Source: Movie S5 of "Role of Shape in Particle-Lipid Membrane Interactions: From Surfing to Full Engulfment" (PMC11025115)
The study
The authors mix cell-free giant unilamellar vesicles (GUVs, made of DOPC lipid) with micron-scale rods of SU-8 polymer, and test how rod shape and orientation, membrane tension and adhesion strength affect how the two interact. A non-adsorbing polymer, polyacrylamide (PAM), creates a tunable, nonspecific depletion attraction between rod and membrane and between rods.

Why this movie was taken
It is part of the work at moderate rod concentration (about 1.0 wt %), where rods can cluster. It follows a cluster of two round-tipped rods, a shorter one attached to the end of a longer one, and one low-tension vesicle, in PAM at 0.5 wt % or higher. Images overlay bright field and fluorescence in one grey-scale panel: the membrane carries a small fraction of rhodamine-labelled lipid; the rods are not fluorescent and are seen in bright field. The printed clock runs from 0.0 to 132.0 s. Scale bar 10 µm.

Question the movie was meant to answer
How do the two rods of a cluster and the vesicle membrane behave, relative to each other, over time once they are in contact?

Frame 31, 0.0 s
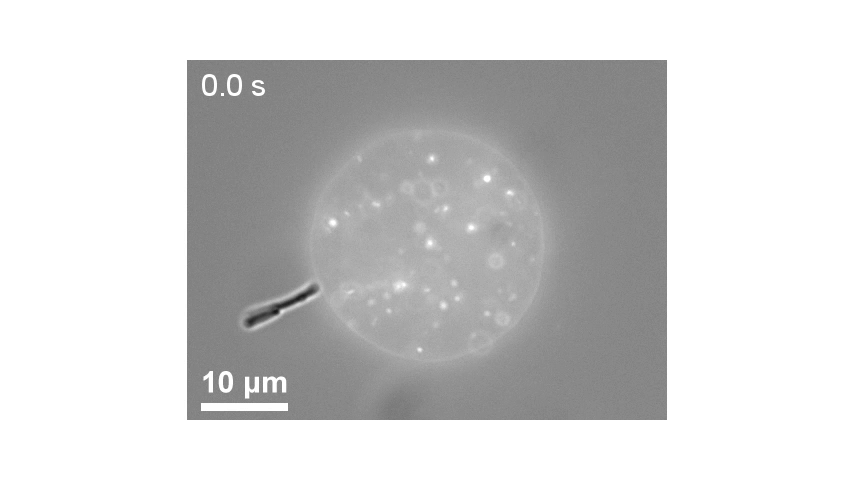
This is a cell-free system with three working parts: a fluid DOPC bilayer closed into a giant vesicle about 26–27 µm across, two stiff SU-8 rods, and dissolved PAM coils. The coils are excluded from a thin layer next to every surface. When two surfaces come close, these layers overlap and the coils gain free volume, so their osmotic pressure pushes rod against rod and rod against membrane. No receptor or specific bond is needed. Contact area sets the energy gained, so long flanks should attract more strongly than rounded tips. Wrapping a rod costs bending energy and work against tension, which a low-tension vesicle with spare area can better afford. The movie tests how rod–rod and rod–membrane attraction play out together.

At the start, the two rods form a cluster about 9 µm long whose rear half is clearly thicker than its front. The shorter rod probably lies flank to flank along the rear of the longer one, their far ends nearly flush, and the step in the outline marks the shorter rod's front end. That is the arrangement depletion should favour, since it shares the most surface. Only the longer rod's tip meets the vesicle, end-on and at or very near the membrane, so little membrane contact can be in use. The rhodamine-labelled contour stays smoothly round there, with no resolved wrapping; low tension cannot be judged from one frame. Smaller vesicles and bright lipid clumps appear within the outline, probably leftovers of vesicle formation.

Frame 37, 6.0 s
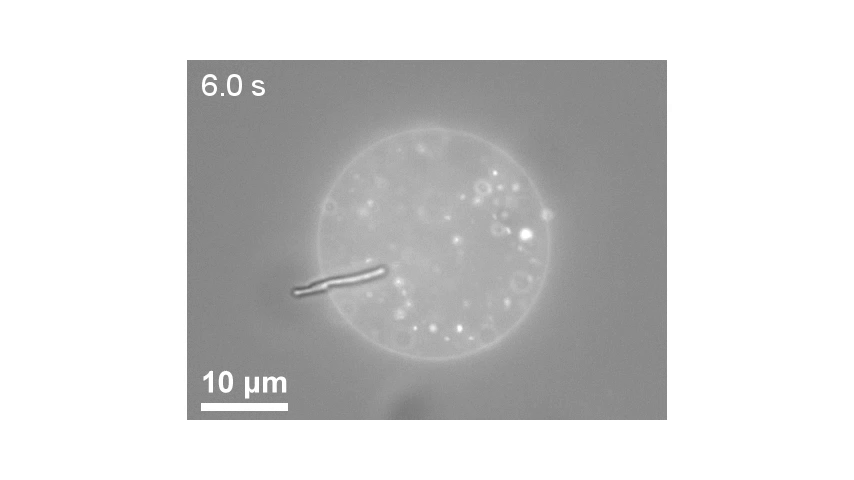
The membrane takes in the longer rod in one abrupt step and draws it along the shorter one. For about 5 s only the longer rod's tip touches the membrane, with no resolved wrapping, while the shorter rod, about 4.3 µm long, lies flank to flank against the rear of the longer one, about 9 µm long. Between 5 and 6 s the longer tip moves 7–8 µm inward from the contour. The longer rod now lies almost entirely inside the outline, and the shorter rod remains outside.

Diffusion should move rods this long less than a micrometre in a second, so depletion adhesion probably pulled the longer rod in once contact could spread along its flank. In the same second the overlap between the rods falls from about 4.3 to 2 µm and the cluster lengthens from about 9 to 11 µm. The rods slide past each other without parting. Membrane wrapping therefore probably outcompetes part of the rod–rod flank contact, since a surface covered by membrane can no longer rest against the other rod.

The membrane may have wrapped the longer rod as an inward tube, or that rod may have laid itself along the vesicle's upper or lower face; the unchanged contour and unresolved lipid around the rod cannot decide.

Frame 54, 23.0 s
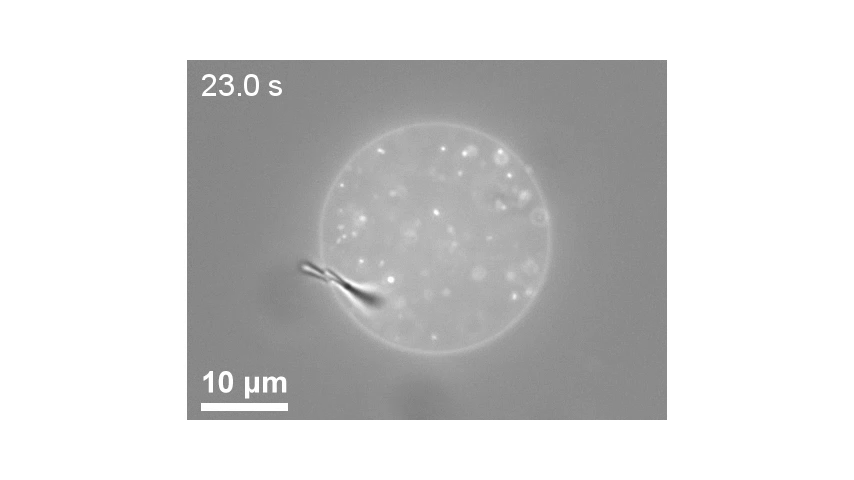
The longer rod swings about the membrane entry site while the shorter rod stays outside, and the two rods finish sliding into a nearly end-to-end arrangement. Their overlap falls from about 2 µm at 6 s to 1.3 µm by 8–9 s and about 1 µm by 16 s. Losing this flank contact makes the joint looser, and it stays near the contour, probably at a membrane neck, as the longer rod turns roughly 40° from its near-radial direction, mostly between 12 and 17 s, then holds roughly that angle. The shorter rod turns too, but the angle between them changes: a shallow V at 12 s, nearly straight at 14 s. Depletion pushes surfaces together without fixing an angle, so a short end contact can act as a hinge; out-of-plane tilt may exaggerate the bend.

Early on, the inner rod is sharp together with the equatorial membrane. On the upper or lower face it would sit many micrometres out of focus, so this now favours inward wrapping, although no lipid sleeve is resolved. The round, unchanged vesicle argues against rupture. By 23 s the inner tip blurs, leaving the focal plane. Thermal rotation could explain this slower swing, probably without further engulfment.

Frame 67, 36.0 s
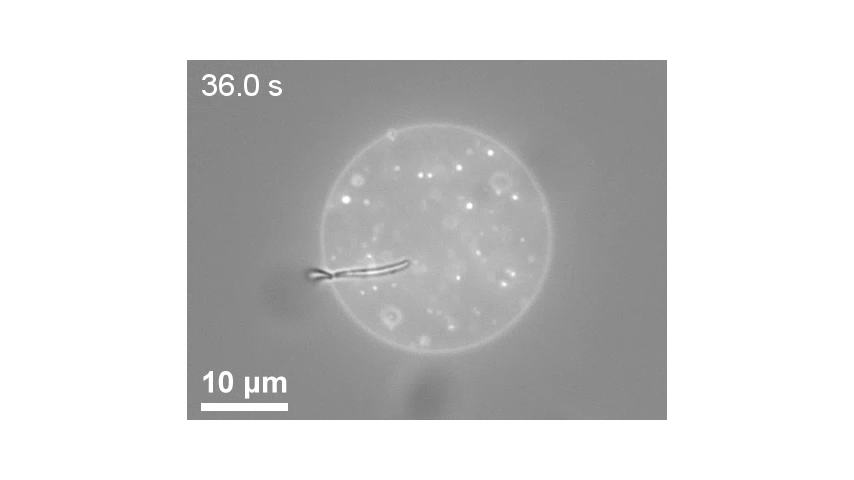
The longer rod swings back from its oblique position toward the vesicle interior, about 35–40° in projection, while the junction stays at the contour and the shorter rod outside. Most of the turn lies between 25 and 32 s. A brief refocus about 4 µm off the equator at 27 s brings the inner tip into focus and blurs the shorter rod, so the tip was tilted out of plane yet within the outline. By 34–36 s the whole rod is sharp with the equatorial membrane, reaching about 9 µm inward, where the vesicle's upper and lower faces would be over 10 µm away. This strongly favours a rod in an inward membrane tube, though no sleeve is resolved.

The longer projection is thus probably lost tilt, not further engulfment. A joint kinked about 35° at 34 s and straighter by 36 s fits the hinge. The reversal suggests thermal swinging about the neck, though flow is possible. Why the shorter rod stays out remains unresolved; closing the membrane around the stepped junction may be costly.

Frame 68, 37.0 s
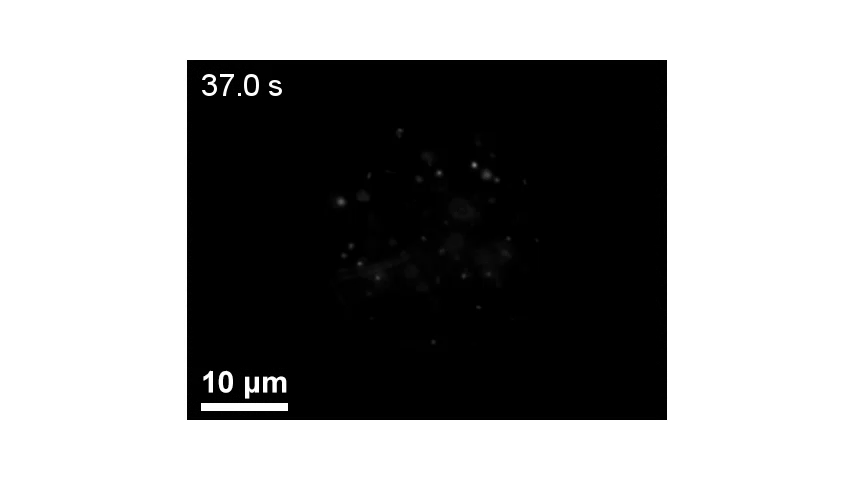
The longer rod probably carries a sleeve of vesicle membrane: with bright-field light apparently off, a faint elongated rhodamine signal lies inside the vesicle, close to where the longer rod lay a second earlier and with nearly the same slant. SU-8 does not fluoresce, so lipid along the rod is the likeliest source. This is the first direct hint of the inward tube that earlier notes could only infer. In another movie of this study, single engulfed rods likewise show as a bright rhodamine line inside the vesicle when only fluorescence is recorded. A tube seen from the side stacks two bilayers within about a rod's width, so it could stand out even while the single-bilayer contour is almost lost at this exposure.

The signal is weak and patchy, and a bright lipid clump beside it or fluorescence scattered by the rod could contribute. No comparable signal appears where the shorter rod sat outside, consistent with it remaining unwrapped, though too dim to prove it. The internal lipid specks still fill the same round area, so the darkness reflects the changed illumination and not vesicle rupture.

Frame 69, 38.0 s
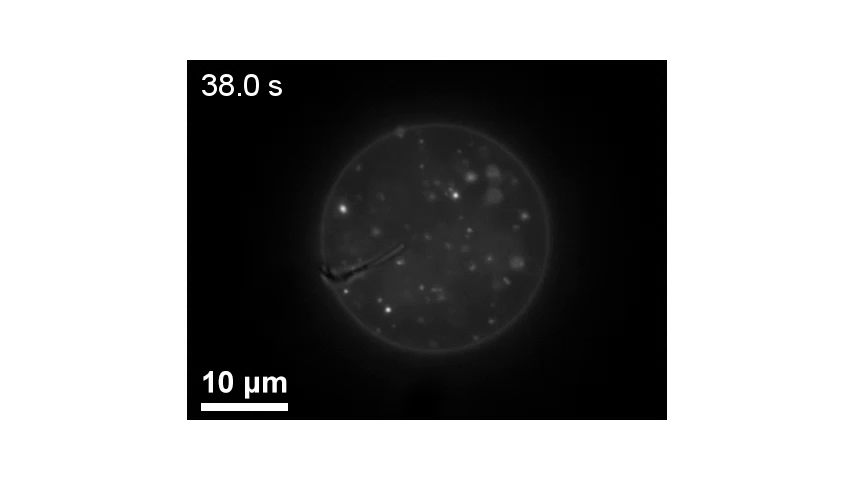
The cluster keeps its partly engulfed arrangement, and the vesicle remains sealed and round, about 26 µm across. With the rhodamine contour visible again, it can be followed all the way round except where the cluster crosses it, which rules out rupture during the dark frame. The longer rod still reaches about 9 µm inward from the entry site and is turned at most about 10–15° from the faint streak of a second ago, so this is slow swinging without further uptake.

The rods form a sharp kink at or just inside the contour, supporting a bendable joint held by depletion. The contour looks slightly flattened beside it, perhaps where membrane is drawn into the neck, though refraction at the rods could distort it.

The longer rod appears mainly dark with pale edges, not as a bright lipid outline. This does not weaken the 37 s reading, because in another movie of this study engulfed rods look much the same once bright field is added, although fluorescence alone shows lipid along them. The missing outer signal at 37 s still says little about whether the shorter rod is wrapped.

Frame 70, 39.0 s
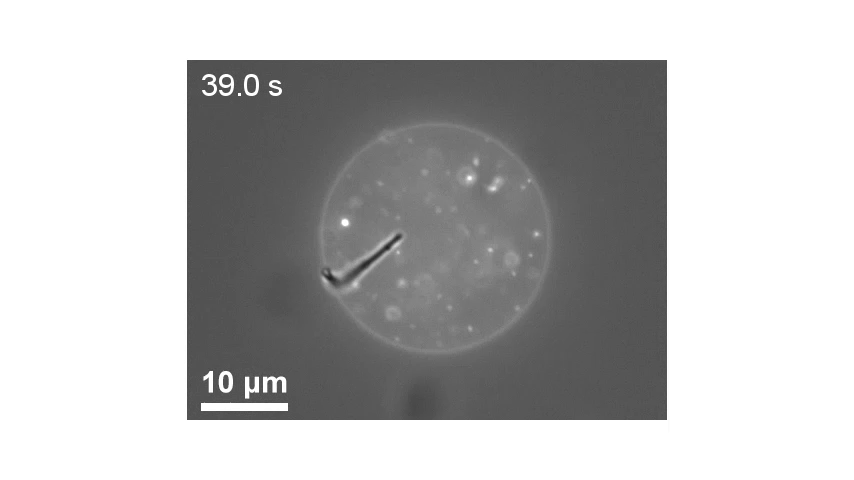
The rod cluster is folding more tightly at its joint, and the joint now sits up to about 1 µm inside the vesicle's contour. The longer rod still reaches about 9 µm inward but has turned a further 10–15°. The shorter rod has barely turned, so the angle between them narrows from roughly 125° to 110° in projection. This is the strongest support so far for a hinge held by depletion.

The shorter rod spans only about 2 µm, lying obliquely between the joint and the contour. It is no longer clearly outside, as I described at 36 s. It may be laying its flank against the membrane, gaining contact area, or starting to be drawn in behind the joint; thermal swinging with tilt could look similar over one second.

With bright-field contrast restored, the pale fringe beside the longer rod is probably optical and not evidence of a lipid sleeve. The vesicle stays round and unbroken, so the bending costs it no visible deformation.

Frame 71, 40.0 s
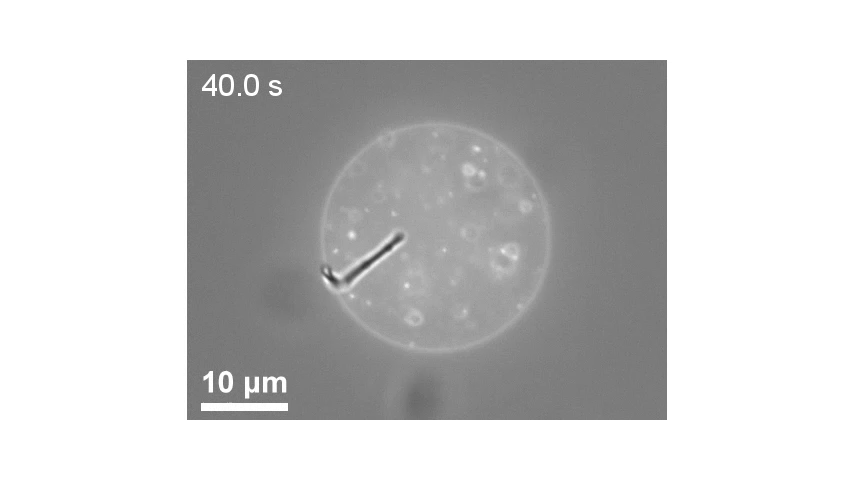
The joint between the rods keeps closing, and this time the shorter rod does the moving. It turns roughly 10–15° in projection while the longer rod holds its direction within a few degrees and still reaches about 8–9 µm inward. The rods now meet at close to a right angle. In the previous second the longer rod turned instead, so either partner can pivot, as expected if depletion holds the ends together without fixing their angle.

The shorter rod's rotation brings it nearer to the line of the membrane, though it still lies obliquely. This slightly favours its flank settling against the bilayer over being drawn in behind the joint, since more flank contact would lower the depletion energy. One second of thermal swinging or tilt could look the same. A pale line now separates the rods at the bend, but it may be a bright-field fringe, so I would not call it detachment.

The vesicle stays round and sealed. Its enclosed lipid particles shift noticeably or change focus, consistent with a fluid lumen in which they move freely.

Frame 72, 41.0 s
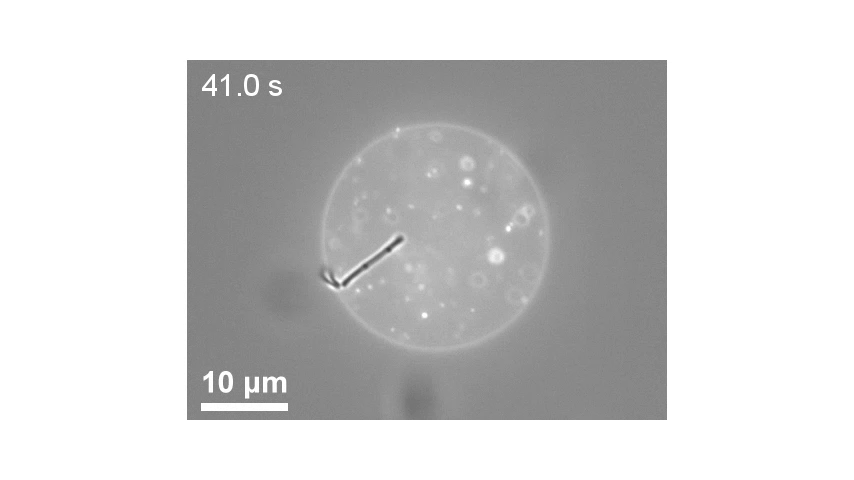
The joint stops closing visibly, and the cluster stays folded near a right angle with the longer rod inside the vesicle. That rod keeps its direction within a few degrees and its reach of about 8–9 µm, so there is no sign of further uptake or expulsion.

The shorter rod changes instead: its outline turns fainter and forked, probably because it tilts out of the focal plane while the longer rod stays sharp. A fork is more likely defocus fringes than a split rod. Its projected angle is therefore too uncertain to support the flank-settling I favoured at 40 s; tilting about the joint fits as well. The pale gap at the bend persists, but the ends remain adjacent, so detachment is still not shown.

The enclosed lipid particles rearrange widely within a second, some probably changing depth or focus, while the longer rod holds nearly still. This suggests that the rod is constrained at its entry site, although its larger drag also slows it.

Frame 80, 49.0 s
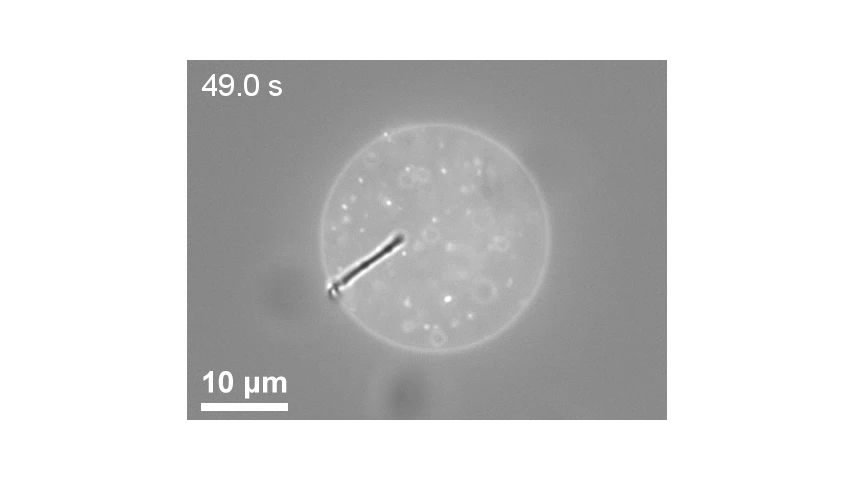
The cluster stays pinned at its entry site: the longer rod rocks without going deeper, while the shorter rod swings freely about the joint. The longer rod turns about 10° one way by 42 s, some 13° back by 44 s, dips again at 47 s, then returns close to its starting direction. Its inward reach stays near 8–9 µm, so this looks like confined thermal motion, with no net uptake or expulsion.

The shorter rod remains a foreshortened, out-of-focus shape through 46 s, then appears by 48–49 s on the other side of the joint, roughly continuing the longer rod's line outward. It has probably passed through a steep tilt, opening the right-angle fold. This argues against the flank-settling I favoured at 40 s and against its being drawn in: depletion seems to keep the ends together but free to pivot.

The longer rod looks curved at 48 s, while sharp along its length, and straight at 49 s. SU-8 is stiff, and some rods in this study are permanently curved, so a slightly curved rod rolling about its long axis is likelier than bending by the membrane; tilt may add to it. The vesicle stays round and sealed.

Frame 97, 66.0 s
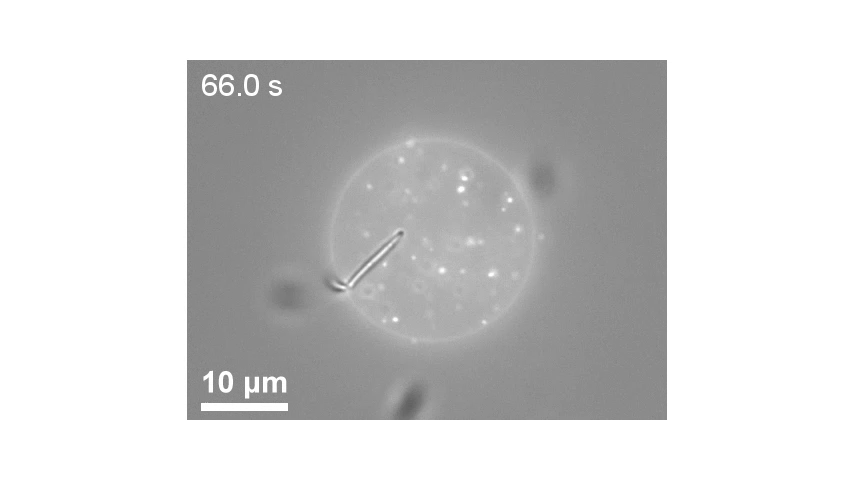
The cluster stays trapped in its half-engulfed state: the longer rod still reaches about 9 µm inward, and the shorter rod remains outside at the joint. The longer rod ends the interval only about 8° from its 49 s direction, after swinging up to 17° away at 59 s. Its inner end blurs at 55 and 60 s, so it probably rocks through depth about the entry site, with no net uptake. Its outline again looks curved at 52 and 63 s, as a slightly curved rod would when it rolls.

The shorter rod looks foreshortened and ends kinked by about 60° away from the longer rod's line, so depletion still seems to hold a bendable joint.

The vesicle is not shrinking. Its contour narrows from about 26 to 23 µm at 58 and 66 s but widens to about 25 µm in between, which fits refocusing several micrometres off the equator. The longer rod switches from mainly dark to pale between these planes while staying fairly sharp, so it probably lies at an intermediate depth, well away from the upper and lower faces. That again favours an inward membrane tube.

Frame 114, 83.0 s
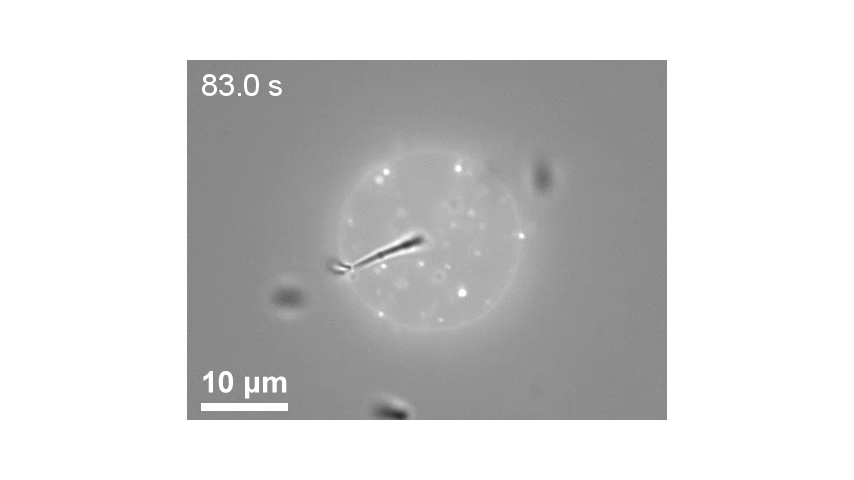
The longer rod swings while its membrane neck probably slides, but engulfment goes no further. It turns about 35° by 77 s, in two bursts before 71 s and after 74 s with a partial swing back between them, then back roughly 10°. It still reaches about 9 µm inward. The junction shifts about 2 µm along the contour while the vesicle stays put, as a fluid DOPC bilayer would allow; vesicle rolling could look similar.

The shorter rod folds almost parallel to the adjacent membrane between 69 and 74 s, making a near-right angle with its partner, then opens to about 140–160° in projection. Any flank contact was therefore brief and led to no visible wrapping, while depletion kept the joint bendable.

The vesicle's narrowing to about 21 µm after 77 s is probably refocusing away from the equator, since nearby free rods sharpen as it happens. The longer rod's inner end blurs while the junction stays sharper, so the rod probably slants back toward the vesicle's mid-depth, consistent with an inward tube; its sleeve remains unresolved.

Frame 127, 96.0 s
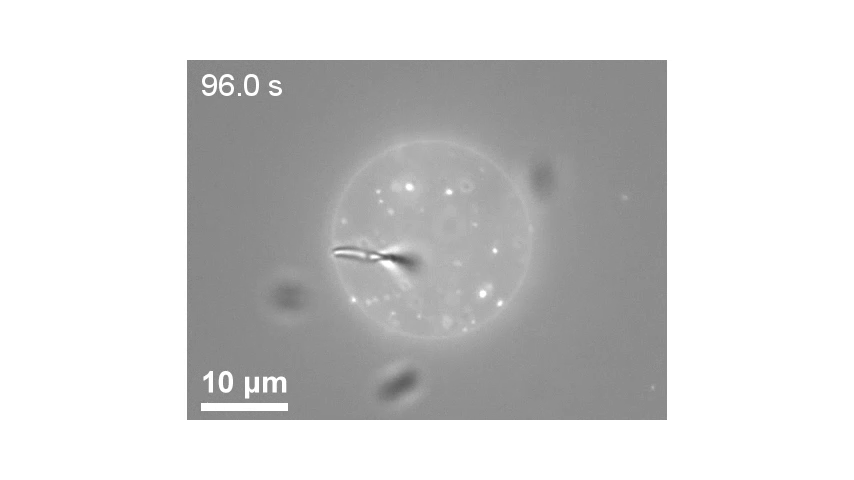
The cluster probably slips further into the vesicle in a second abrupt step, so the "trapped" half-engulfed state I described at 66 s may have been only long-lived. Through 87 s a short, foreshortened stub protrudes past the contour while the longer rod turns about 25° and stays extended inward. One second later, at 88 s, the joint has jumped about 1.6 µm inward and the shorter rod is unfolded. Its outer tip stays put, and when focus improves at 90 s that tip lies at the membrane with the joint about 4 µm inside, which is the shorter rod's own length.

The shorter rod therefore seems to have swung inward about its outer tip while the longer rod tilted through depth, shortening its projection and blurring its inner end: the cluster spans about 11 µm, less than the roughly 13 µm the two rods add up to. Depletion would favour this by wrapping the shorter rod's flank, but no membrane sleeve is resolved, and refocusing toward the equator widens the contour by 1–2 µm, exaggerating the entry. The pale-to-dark switch moves with focus, so it cannot mark the joint by itself. The vesicle stays round and sealed; complete engulfment is unproven.

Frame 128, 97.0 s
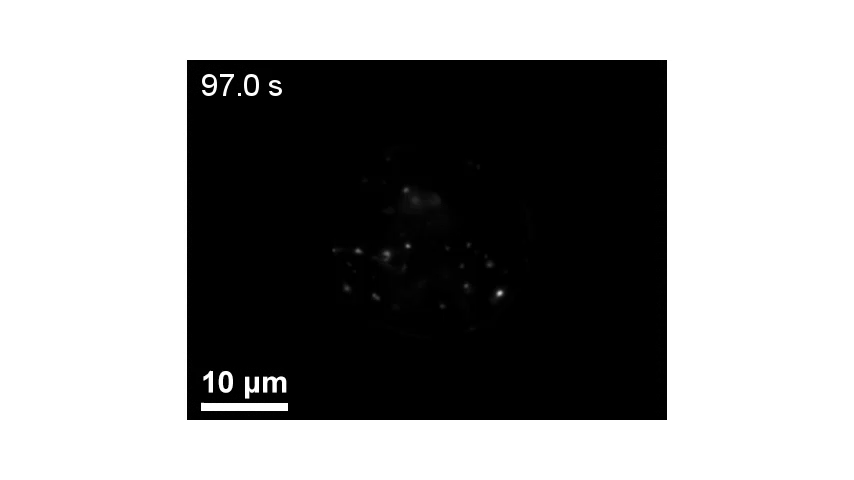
The cluster probably still lies inside the vesicle's outline, with membrane lipid close to it. With the bright-field light apparently off, weak rhodamine spots line up where the rods lay a second ago: one at the outer tip, one about 3 µm further in, and a brighter patch with a faint curved tail about 6 µm in, near or just beyond the kink. A patchily resolved membrane sleeve could produce this, with extra lipid near the joint, where the membrane must follow a step or gap between the rods.

The evidence is no stronger than at 37 s. Similar spots are scattered through the lumen, and rod ends can scatter or guide membrane glow, so the alignment could be chance or optical. No signal protrudes beyond the vesicle, which fits the inward slip at 90 s, but an unwrapped rod would be invisible here anyway.

The lipid particles still occupy much of the same round area, and faint arcs of contour remain, so nothing suggests rupture; engulfment of the shorter rod is still unproven.

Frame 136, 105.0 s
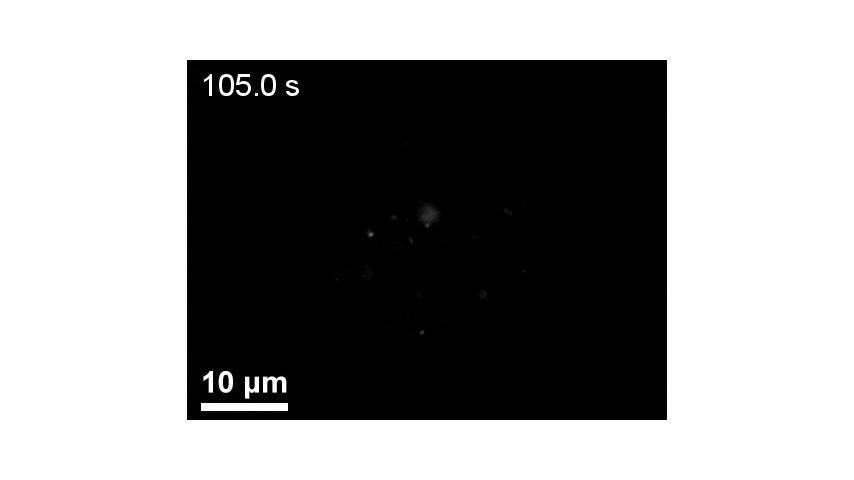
The vesicle probably remains sealed, but the rods cannot be followed here, because SU-8 does not fluoresce and the bright-field light appears to be off throughout. The contour is also too dim to trace. Even so, the lipid particles stay within a rounded region no more than about 23 µm wide and none visibly spreads beyond it, as expected if an intact bilayer confines them. They rearrange and brighten or fade from second to second, probably by moving through depth in a fluid lumen.

The row of spots I linked to a membrane sleeve at 97 s breaks up within two seconds: at 98 s a dimmer spot remains near the outer tip and the middle one is gone or displaced, and by 99 s the tip spot is gone too. Most were therefore probably free particles aligned by chance. The patch near the presumed joint lasts longer, shifting only about 2–3 µm by 101 s, before I can no longer identify it reliably. It could be lipid held near the joint, or simply a slower clump. Whether the shorter rod is wrapped, or the cluster moved, remains unanswered.

